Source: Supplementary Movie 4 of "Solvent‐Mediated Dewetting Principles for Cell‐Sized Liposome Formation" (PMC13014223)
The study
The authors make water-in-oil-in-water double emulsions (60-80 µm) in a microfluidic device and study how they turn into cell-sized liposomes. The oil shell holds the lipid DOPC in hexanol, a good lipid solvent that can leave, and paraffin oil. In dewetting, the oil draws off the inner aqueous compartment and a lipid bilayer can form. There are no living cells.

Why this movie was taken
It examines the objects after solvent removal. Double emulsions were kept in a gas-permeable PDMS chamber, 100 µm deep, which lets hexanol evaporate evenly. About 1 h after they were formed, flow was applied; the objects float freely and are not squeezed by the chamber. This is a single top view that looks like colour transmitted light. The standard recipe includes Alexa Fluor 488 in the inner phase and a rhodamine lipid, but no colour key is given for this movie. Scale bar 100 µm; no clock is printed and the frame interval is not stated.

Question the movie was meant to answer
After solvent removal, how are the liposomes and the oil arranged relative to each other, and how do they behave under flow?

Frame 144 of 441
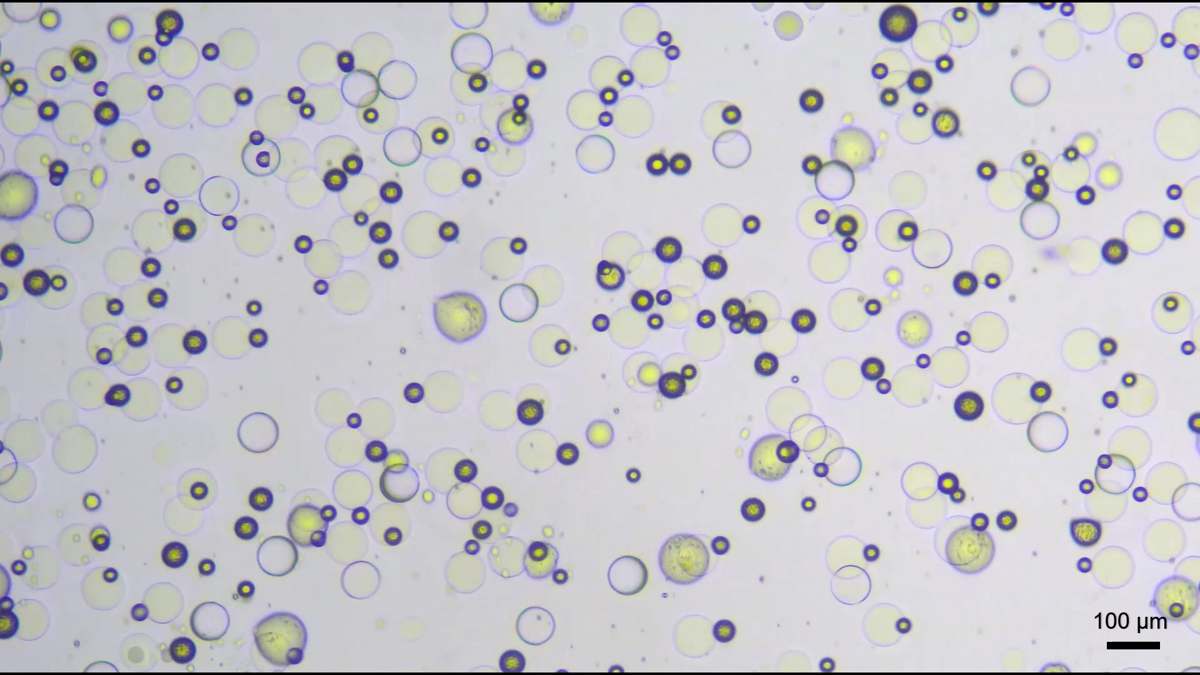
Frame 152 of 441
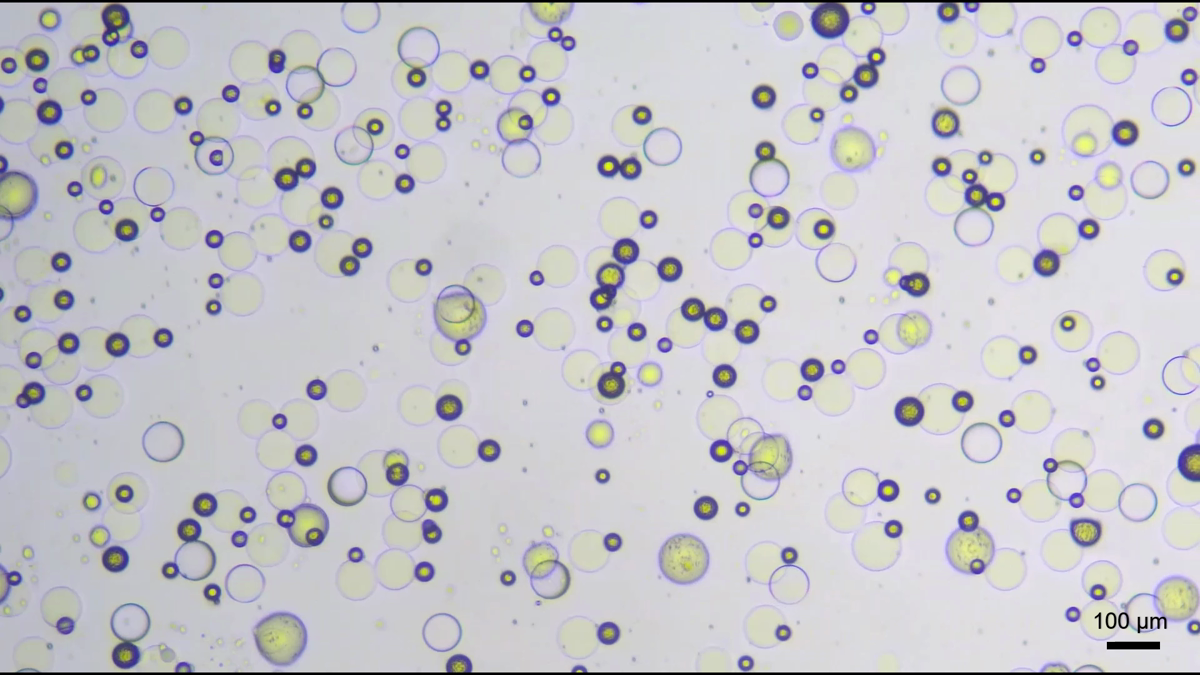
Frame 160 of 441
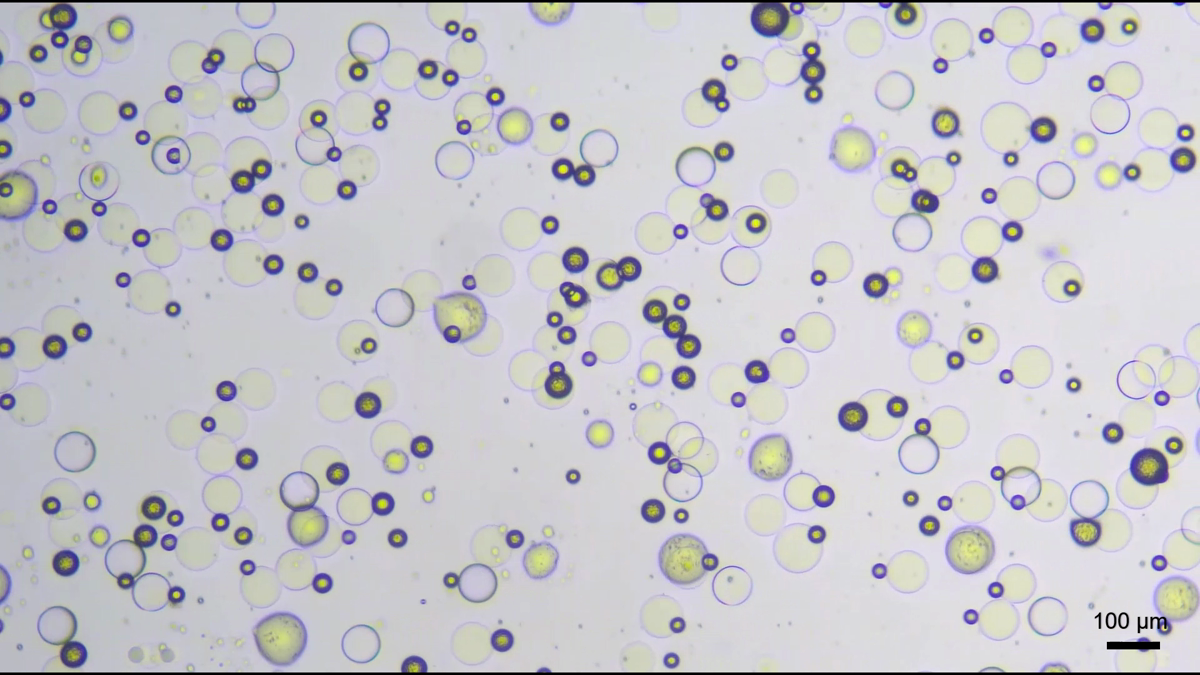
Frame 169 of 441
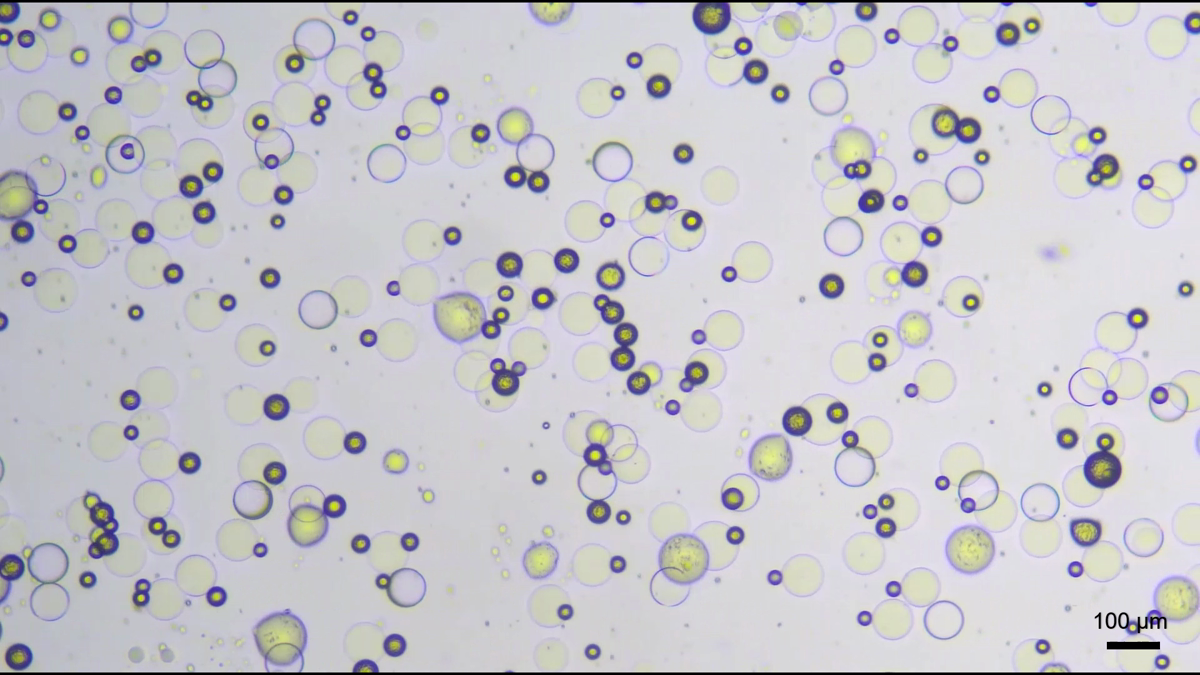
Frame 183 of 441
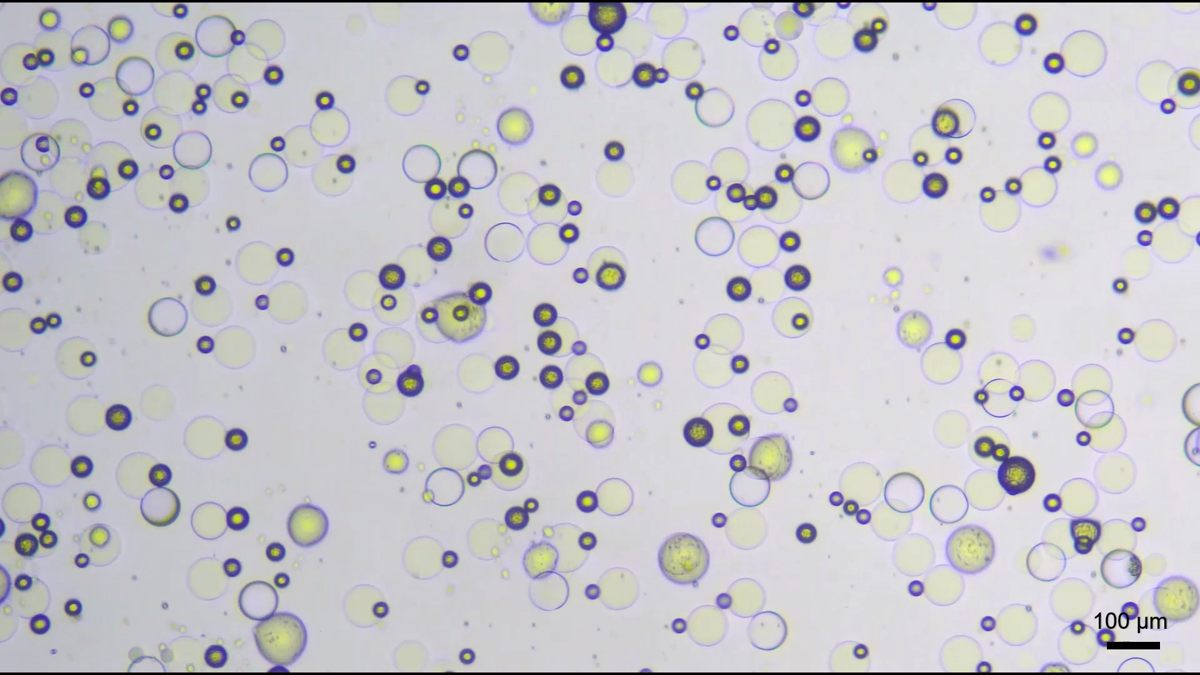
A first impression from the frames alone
Bound oil pockets seem to sort by size: small, pale-centred drops lead and larger, dark-edged drops trail. The notes count 143 trailing and 84 leading pockets but treat them as one population. In the close-ups the two groups look different. Drops on the downstream (leading) side are mostly small, thin-edged and pale-centred (frames 155, 222, 244, 270, 279, 297, 378, 414). Trailing drops are mostly larger, with thick dark edges and tinted centres (same frames). There are oblique exceptions, for example near frames 323-332. Inference: paraffin oil is lighter than water, so every pocket should point upward. A large pocket could lift its liposome toward the ceiling, where the pocket meets slower fluid and trails. A small pocket may leave the pair near the floor, where the upward-pointing pocket meets faster fluid and leads. The difference in drop appearance would then partly reflect focal height. If so, orientation in flow would report pocket size or net buoyancy and could be used to sort liposomes by residual oil.

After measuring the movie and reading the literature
Small oil pockets lead, large ones trail
In one movie of liposomes carrying a leftover oil drop through a shallow chamber, drops under about 15.5 micrometres in radius mostly travelled in front (22 of 26 tracked pair records) and drops over 17 micrometres mostly behind (33 of 34 that pointed along the flow); why is not settled.

After solvent removal each liposome keeps an oil drop. The paper uses this movie to say that the drop stays attached. Which side the drop takes in the flow also depends on its size.

The size split is seen; its cause is untested. In three widely spaced frames, leading drops had median radii of 14.6, 14.6 and 14.9 um and trailing drops 21.2, 19.8 and 19.8 um (71 leading and 88 trailing contacts). Tracking gave 85 one-to-one records: 29 leading, 49 trailing, 7 roughly on top. Below 15.5 um, 22 of 26 led. From 17 to 26 um, none of 37 led: 33 trailed and 4 were on top. Between those sizes both occurred. Because tracks break, some pairs may be counted twice, so I rest the claim mainly on the single frames. Four small drops were scored as trailing, two of them convincingly.

Centre colour differs too, and not only because of size. At 15-17.3 um the 8 leading and 13 trailing records do not overlap. Seven small unattached drops, expected at the ceiling, have yellow centres like trailing ones. This suggests that leading drops lie lower, but two leading drops reach the yellow range, the four small trailing drops are pale, and no focal stack was available. A difference in composition is not excluded.

The proposed floor-versus-ceiling mechanism met a contrary result. From the published densities I calculate neutral buoyancy at about 9.7 um, well below the observed switch near 16 um, so all measured pairs should rise. Lead and trail speeds do not differ, nor does overall liposome rim contrast. A balance of righting torque, shear and wall contact remains possible, perhaps with the tendency of dumbbells to travel larger end upstream. That known effect fits the leading group but not the trailing one; the opposite polarity with a large buoyant pocket is what is left as new. The authors' earlier work already uses slow, buoyant oil at the top wall.

None of four other opened movies offers the same flow test. I found no report of the pattern in the source text and figures I opened, but Figures 1, 2, 4 and 5 were read only through text or captions.

Deciding tests: focal stacks during slow flow, reversed flow, and altered inner density. Under static buoyancy the switch radius should follow the cube root of the density excess; if shear and torque rule, it should move with flow speed.

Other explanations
These can act together, so the figures do not sum to 1.
1. In-plane hydrodynamic alignment: asymmetric dumbbells turn larger disk upstream (PMC6394751). FOR: predicts pocket-first, as in the 29 leading records. AGAINST: the liposome is larger in every accepted pair, so it cannot alone give 49 trailing. 0.2 as a major part.
2. Wall friction or jamming: 2(R+r) is about 102 um for small and 113 um for large pockets in a nominal 100 um chamber. FOR: the switch lies near where a pair no longer fits upright. AGAINST: six on-top records with 16-20 um pockets, so local depth may exceed nominal or the contact overlaps. Not separated from the best explanation. 0.2.
3. Focus bias in measured radius. AGAINST: free drops of 13-14 um are measured with the yellow look, and liposome radii match. No focus calibration exists. 0.05.
4. Chance contacts or mispairing. AGAINST: 6 co-moving neighbours in the wider non-contact shell versus 116 contacts. FOR: some exceptions are ambiguous, and the single-frame counts include such contacts. 0.05 for the main effect.
5. Two drop populations differing in composition or attachment, giving pale versus yellow at equal size. Not excluded. 0.15.
6. Repeated records of a few pairs. It weakens the tracked p-values; the three single-frame tests argue against it creating the split. 0.03.

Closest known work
Nearest: PMC6394751 (opened in passages; describes Uspal et al. 2013). Same: an asymmetric two-lobed body in a shallow channel takes a fixed polarity, larger lobe upstream. Left as new: in this movie the polarity is opposite for pairs with large oil pockets.
PMC11618511 (opened in passages; earlier hybrid-device paper, apparently the same group): buoyant oil at the top wall moves slower than double emulsions. Same principle; separate drops, not attached pairs.
PMC12198726 (opened in passages): simulated bottom-heavy Janus particle near a wall, gravity torque against shear. No two-lobed pair or size-dependent lead/trail in the passages read.
PMC13102286 (opened in passages): partially dewetted vesicles in confined flow; no such orientation in the passages read.
PMC4735860 and PMC8609574: abstracts only; attached octanol pockets, and purification of giant vesicles.
Five literature searches only.

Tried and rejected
First drop detector gave repeated hits on ring edges; replaced. Modal displacement locked onto wrong peaks; replaced by cross-correlation. First isolation rule found no free drops; relaxed, giving only 9 records. Speed as a height gauge: no lead/trail difference. Liposome rim as a depth gauge: no overall difference, and never validated. Neutral-buoyancy prediction from published densities: failed. Pairs flipping in view: none found, but spans were short. Other movies as replicates: unsuitable. Not done: merging track fragments, focus calibration, counting pocket offsets in Movie 3.

